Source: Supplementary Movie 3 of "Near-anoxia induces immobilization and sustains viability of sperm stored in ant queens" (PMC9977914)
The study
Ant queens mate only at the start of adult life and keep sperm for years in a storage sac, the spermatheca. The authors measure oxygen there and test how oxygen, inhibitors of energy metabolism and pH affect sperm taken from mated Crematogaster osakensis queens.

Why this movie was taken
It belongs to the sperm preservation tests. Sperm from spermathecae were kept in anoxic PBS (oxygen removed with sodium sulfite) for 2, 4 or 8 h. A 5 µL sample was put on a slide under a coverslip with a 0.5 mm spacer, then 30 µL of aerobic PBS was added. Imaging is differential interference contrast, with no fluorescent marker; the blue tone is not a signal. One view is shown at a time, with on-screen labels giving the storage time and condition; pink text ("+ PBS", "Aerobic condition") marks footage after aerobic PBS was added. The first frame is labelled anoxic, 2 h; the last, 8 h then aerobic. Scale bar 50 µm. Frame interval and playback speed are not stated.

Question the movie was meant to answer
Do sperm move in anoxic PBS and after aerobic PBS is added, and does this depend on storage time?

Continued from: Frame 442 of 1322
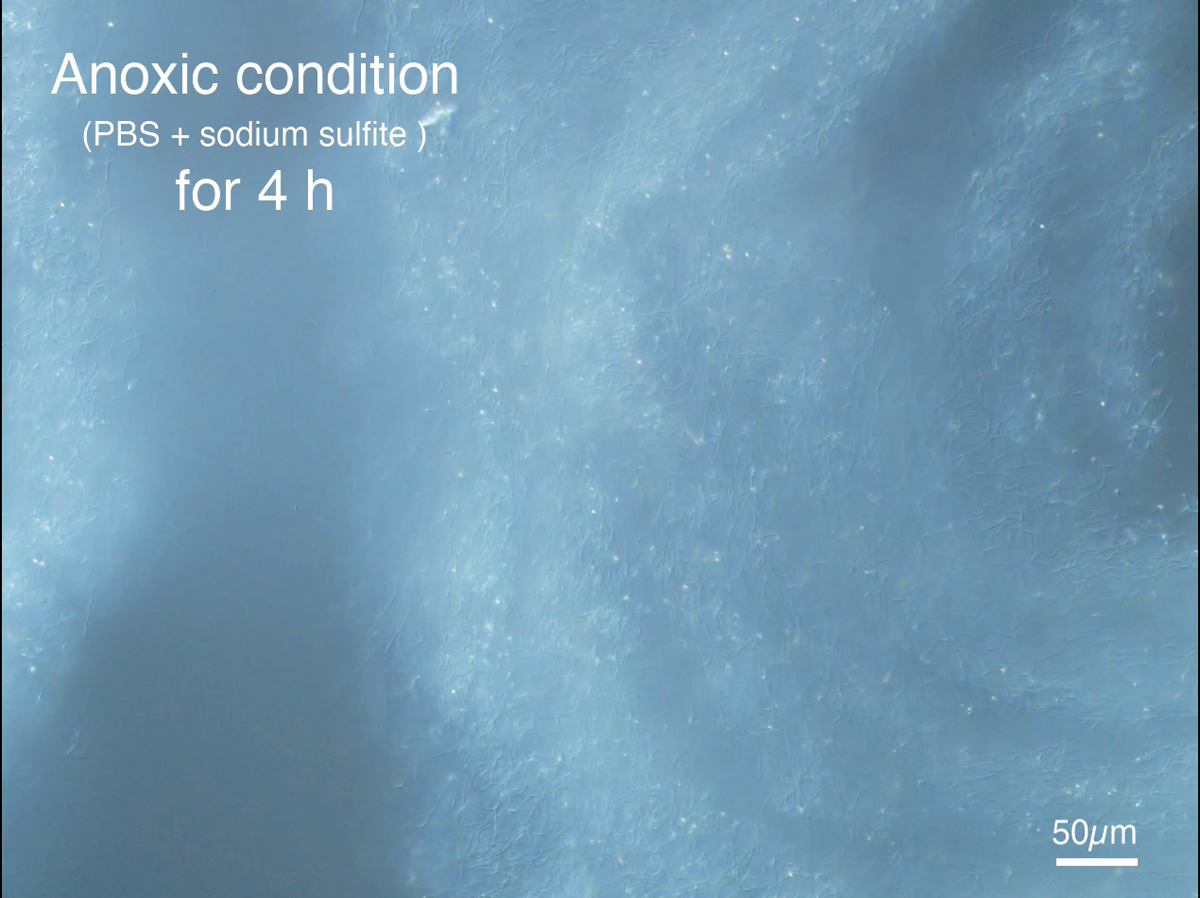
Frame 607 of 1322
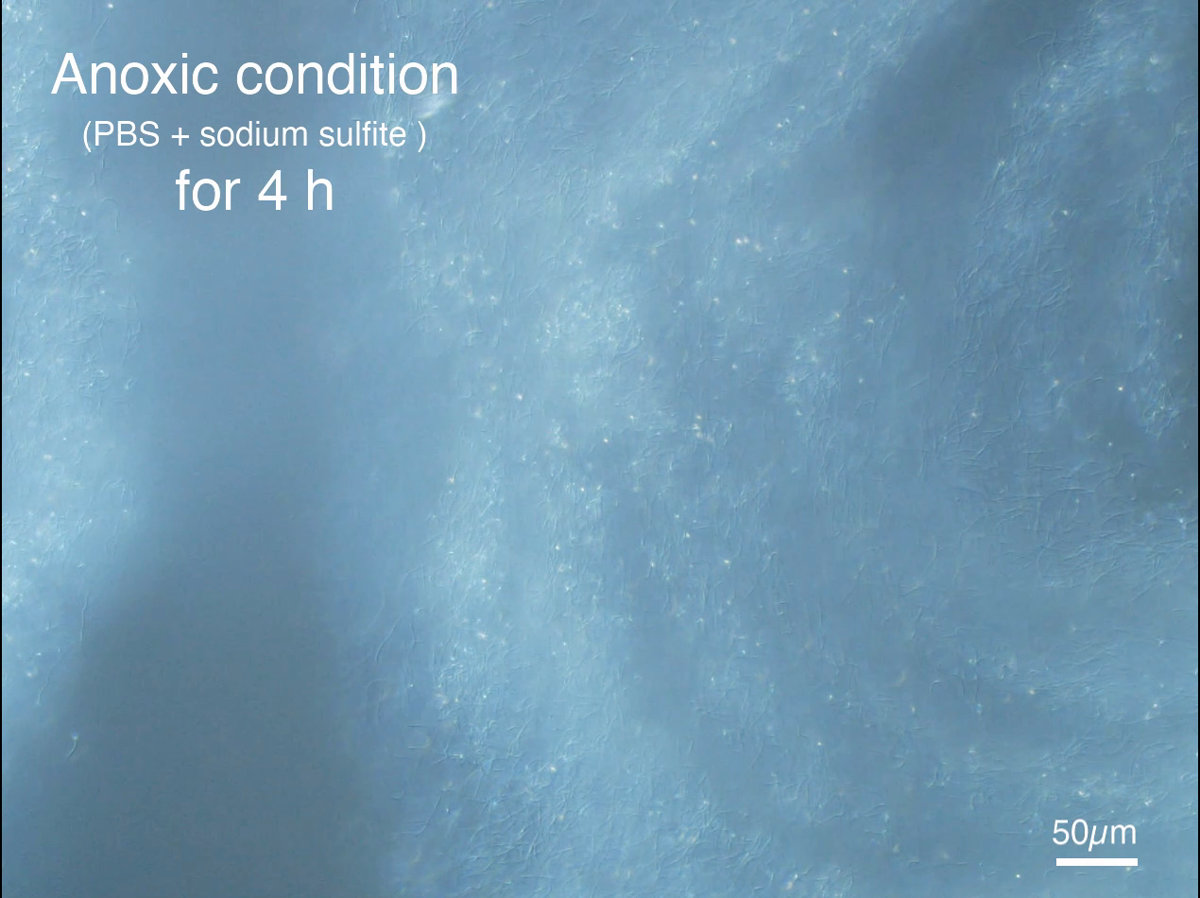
The sperm stay at rest after 4 h without oxygen, and this much longer run strengthens what the first few frames only suggested. On the far side of the mass from the sperm-free gap, tails and bright specks move together by up to about 15 µm. Their bends and crossings persist through short runs and change only gradually over the whole interval. Sperm beside the gap hardly shift, and the gap stays open with no cells visibly swimming into it.

This smooth, graded drift suggests that slow fluid flow or settling is gently deforming the mass as it carries the silent cells. Beating would instead scramble neighbouring tails independently within a few frames, as it appeared to after aerobic PBS in the 2 h test. Some tails and specks come into view or fade as the mass shifts in depth, so faint twitching deep in the mass cannot be excluded.

The axonemes are therefore probably still inactive, with no sign that glycolysis or stored ATP is sustaining beating. Whether they can restart remains untested.

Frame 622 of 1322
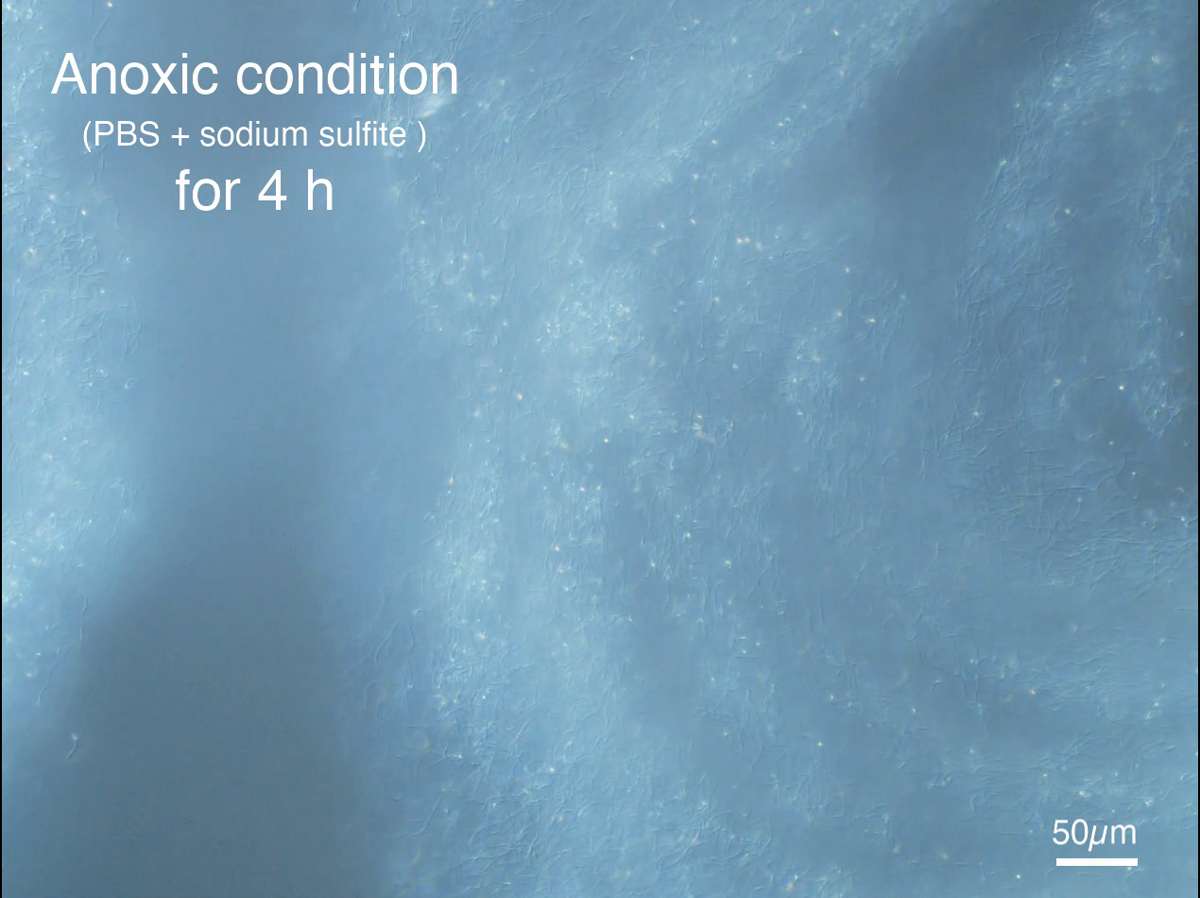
The sperm remain at rest after 4 h without oxygen: even where the mass is drifting most, on the side away from the sperm-free gap, tails keep their bends and crossings while they and the bright specks shift together by only about 1 to 2 µm. Sperm beside the gap stay essentially in place, so the same slow, graded drift is continuing and nothing suggests that the cells drive it.

In the 2 h sample with aerobic PBS, tail patterns appeared to be redrawn within a few frames. If the clips play at comparable speeds, beating that vigorous should have shown here too, although weak twitching in the blurred depths could be missed. Any ATP the sperm still make or hold is therefore not producing visible beating. It may instead support ion pumping and membrane upkeep, but this movie cannot show that, and stillness still does not distinguish rest from lost function.

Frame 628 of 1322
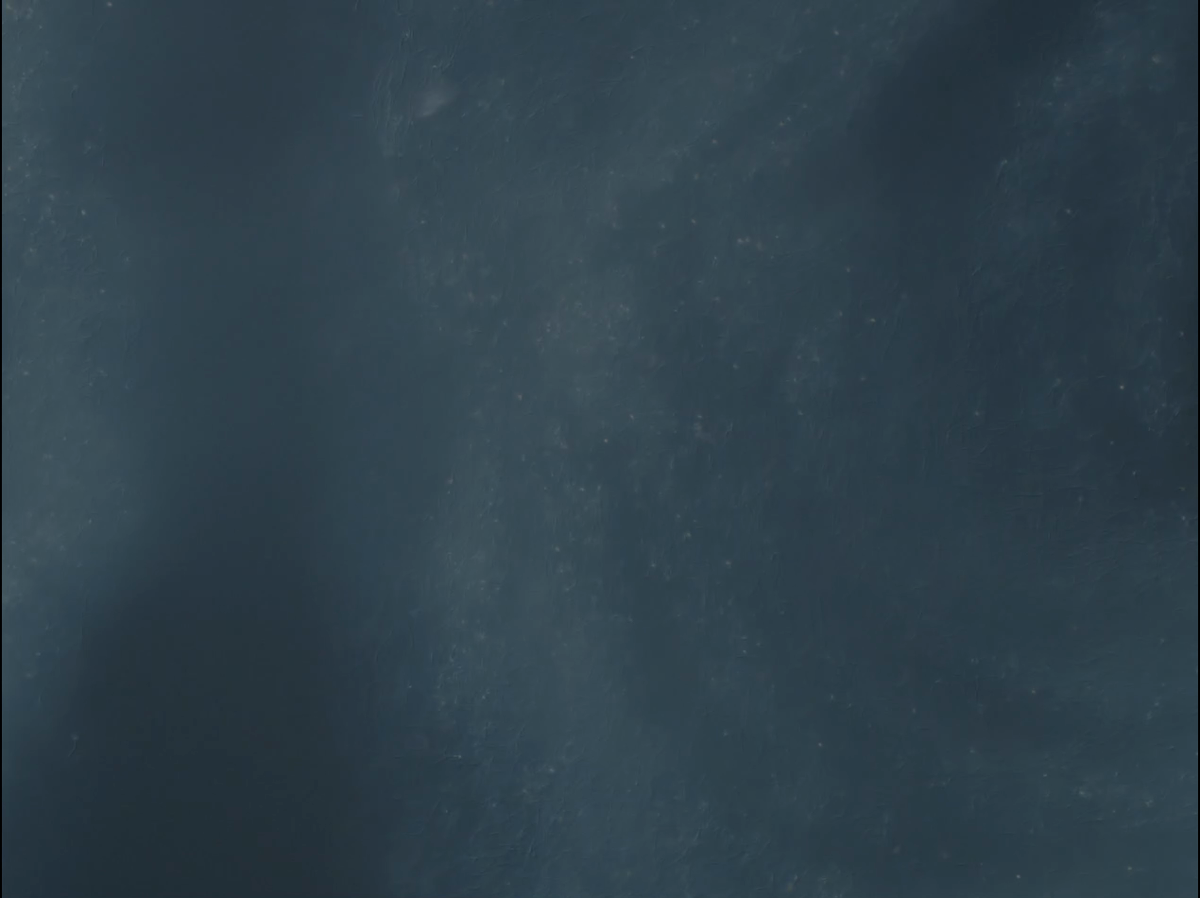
The sperm show no detectable change: the clip is fading out, so the disappearance of most fine tails is lost contrast, not cells moving away or breaking down. While they can still be made out, the bright specks keep their places, and a short stretch of tail projecting into the sperm-free gap keeps its bend and position. The fade hides any weak twitching, so these last frames add little to the longer run before them.

The 4 h anoxic clip therefore ends without visible beating, even among sperm at the open edge of the mass. Some oxygen could seep into a thin sample on a slide. If any did here, the sulfite probably consumed it, or too little reached the sperm to restart their axonemes. Whether the 4 h sperm have kept working mitochondria and dyneins, as the 2 h sperm apparently had, depends on their response to aerobic PBS.

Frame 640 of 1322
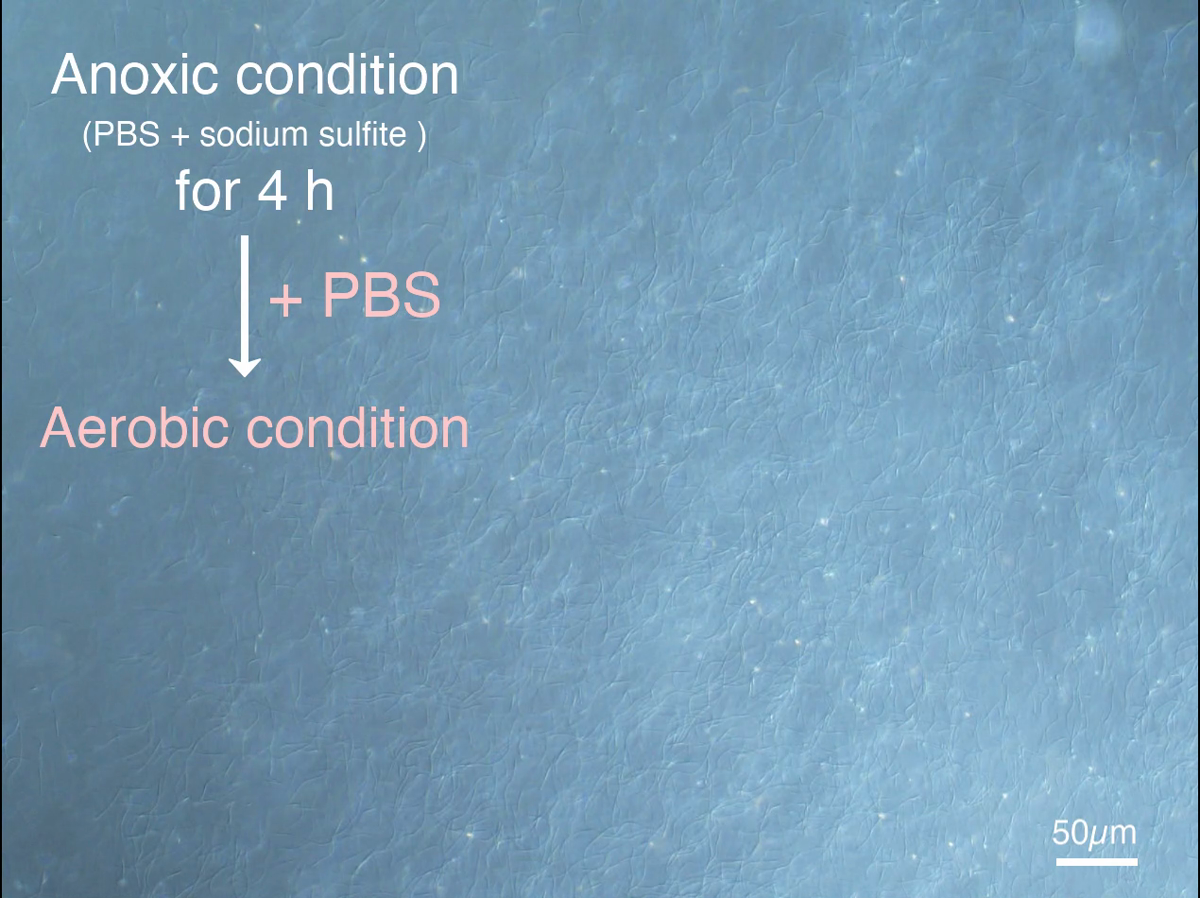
The 4 h sperm have now received aerobic PBS, and they lie as a loose meshwork of single, curved tails across nearly the whole view, without the dense swaths and open gap seen in anoxia. As in the 2 h test, the dispersal happened off camera, possibly in another part of the sample, so inflowing PBS could have loosened the sperm as readily as reawakened tails.

These first few frames do not yet establish beating: the bright specks hold their places, and several tails near them keep their bends, while apparent changes in finer tails are hard to separate from the brightening view. The threads still look intact, with no obvious mass breakdown from 4 h of anoxia plus dilution. If their mitochondria can still respire and their membranes hold ion gradients, renewed ATP should restart the dyneins and redraw the tail pattern, as it apparently did after 2 h.

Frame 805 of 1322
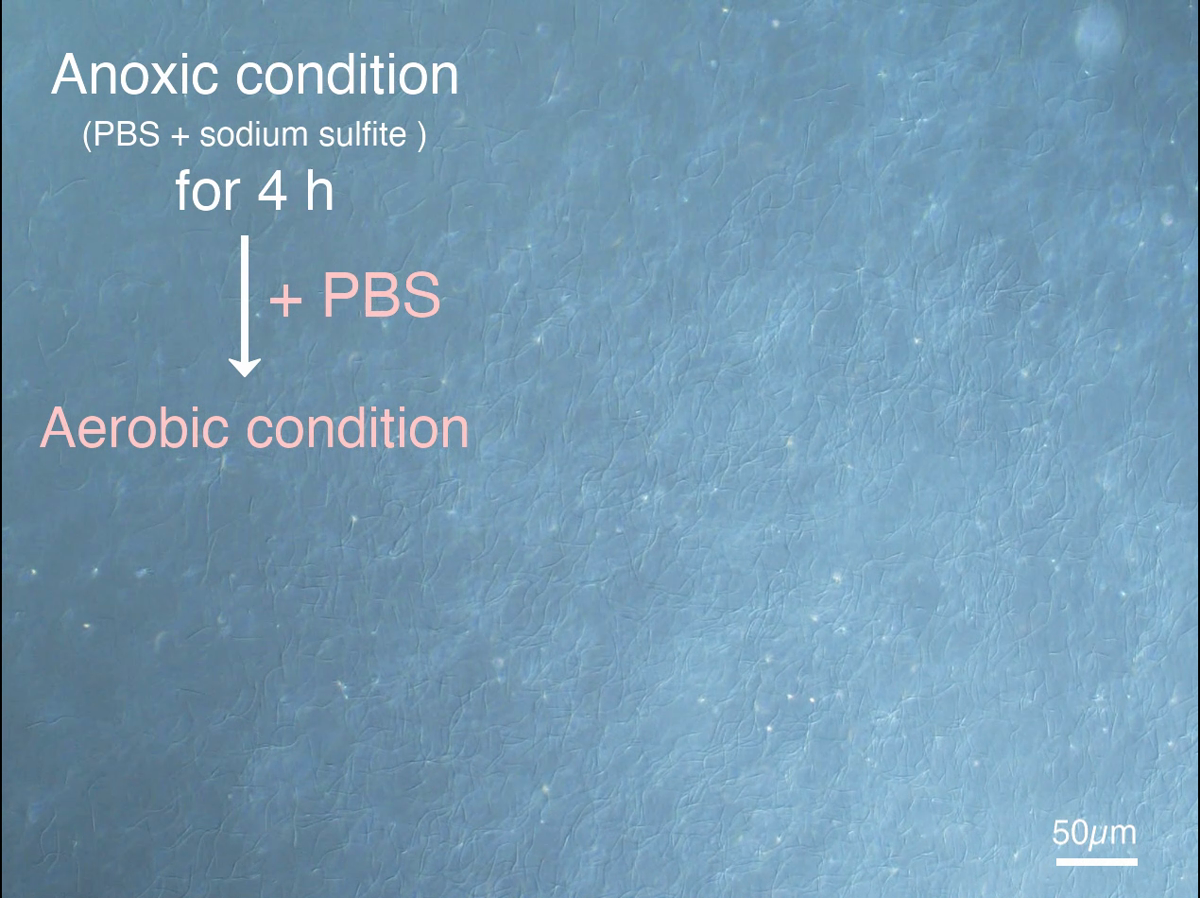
The 4 h sperm show no visible beating in aerobic PBS. They are carried along passively: bright specks and the tails around them drift together at a nearly steady rate, by about 33 to 40 µm in all. Followed along with this drift, neighbouring tails keep their bends and crossings through long runs of frames, as they did in anoxia, and the pattern changes only gradually. In the 2 h sample, tails were redrawn within a few frames although the drift was slower. The transport therefore comes from flow or a shift of the sample, and small focus changes probably account for tails that slowly sharpen or fade.

Four hours without oxygen thus appears to leave most axonemes unable to restart in this clip. Prolonged ATP shortage may have run down ion gradients or damaged mitochondria, so that oxygen no longer yields enough ATP for the dyneins; long exposure to sulfite could do similar harm. Other readings remain possible: leftover sulfite may have consumed the added oxygen, or recovery may need longer than the unstated time since the PBS was added. The tails still look like intact threads, and stillness alone does not show that the cells are dead. Twitching weaker than the focus changes could be missed.

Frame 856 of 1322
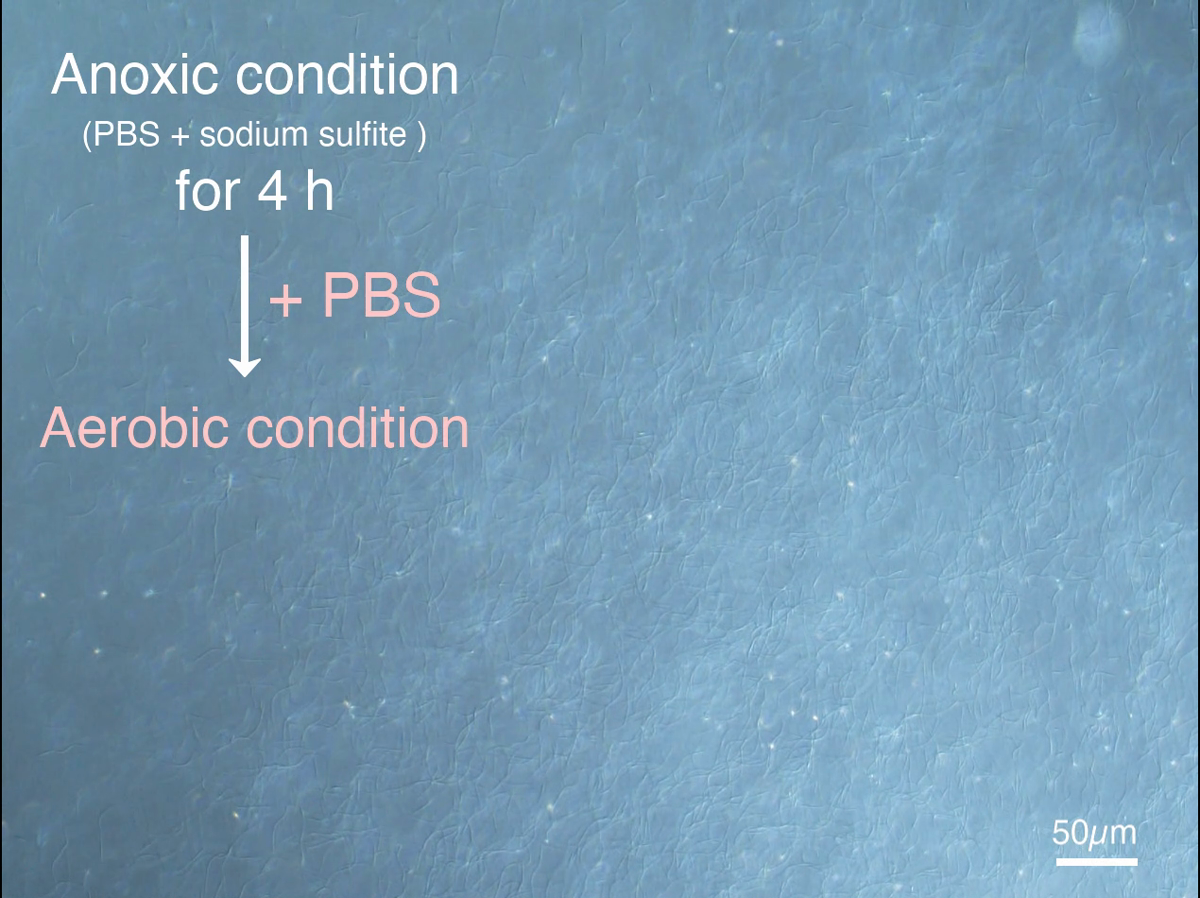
The 4 h sperm remain still in aerobic PBS to the end of this clip. In the meshwork, fine tails around the bright specks keep their bends and crossings as they travel, and the specks keep nearly the same spacing, so there is no sign that neighbouring tails move independently.

The whole meshwork continues its steady passive drift, now by about 10 to 12 µm in the denser part and at roughly the same pace as before. Specks on the sparser side travel somewhat farther, up to about 17 µm. That gradient fits slow flow carrying the cells.

No delayed restart is therefore visible, which weakens the idea that these sperm merely needed a few more moments with oxygen than this clip's opening gave them. A slower recovery cannot be excluded, because neither the clip's real duration nor the time since PBS was added is stated. The contrast with the active 2 h sperm suggests that ability to respond fell between 2 and 4 h of storage, perhaps through failing ion gradients or mitochondria. With one field at each time, a difference between samples, or in how much oxygen reached the cells, could also explain it.

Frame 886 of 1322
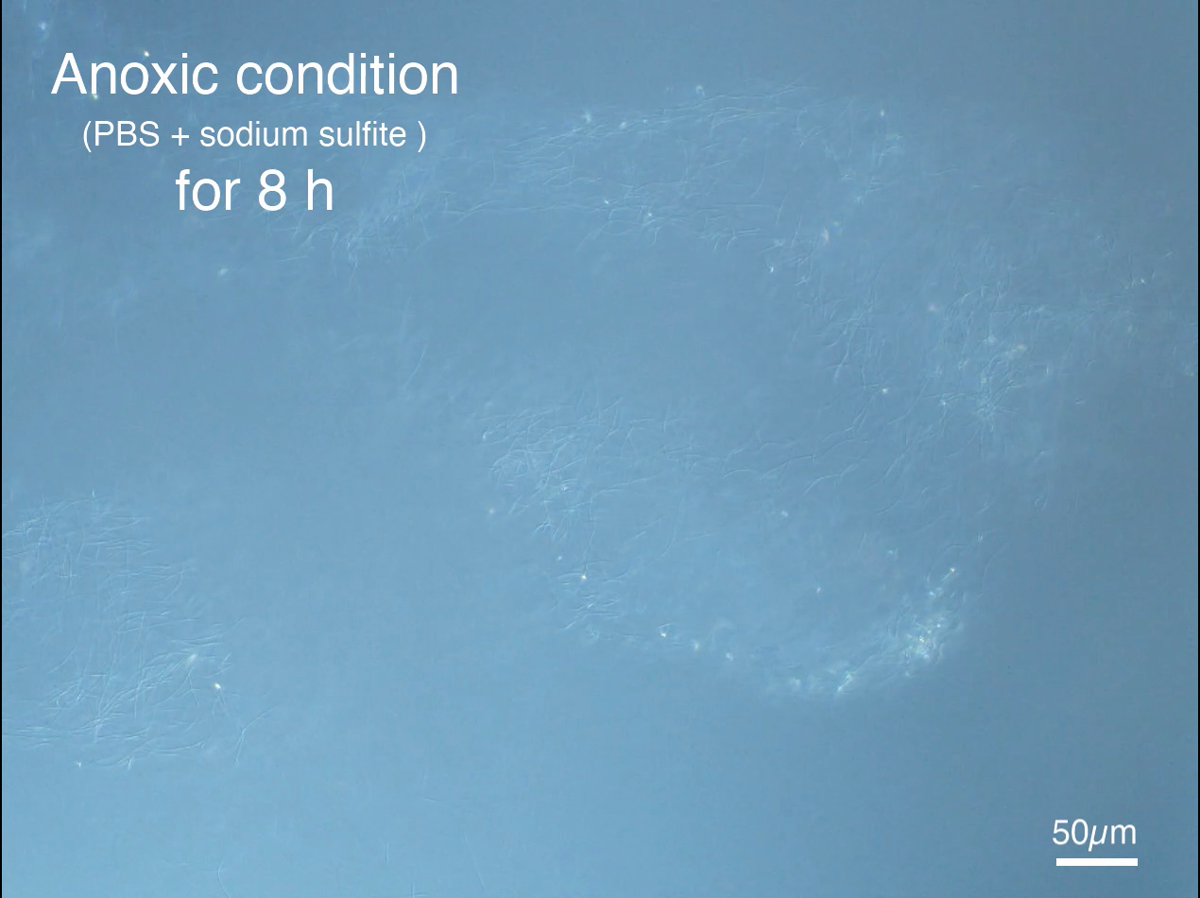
These are different sperm, now kept without oxygen for 8 h, and in the first moments of this clip they appear still. In the smaller clump, tails along its edge keep their bends, including a forked pair projecting into open PBS, and the bright specks beside them stay put. This run covers only a few frames as the view brightens, so slow or sparse beating could be missed. The 4 h aerobic clip faded out just before, without those sperm having visibly restarted.

The 8 h sperm lie in a curved band and a separate clump, with nearly sperm-free PBS between them. Handling could have folded or torn the mass into these shapes, and without beating little would then disperse it. Many tails remain fine, continuous threads, so even 8 h has caused no obvious wholesale breakdown. Longer ATP shortage could still have damaged ion balance or mitochondria invisibly; the aerobic PBS will test whether this stillness is reversible.

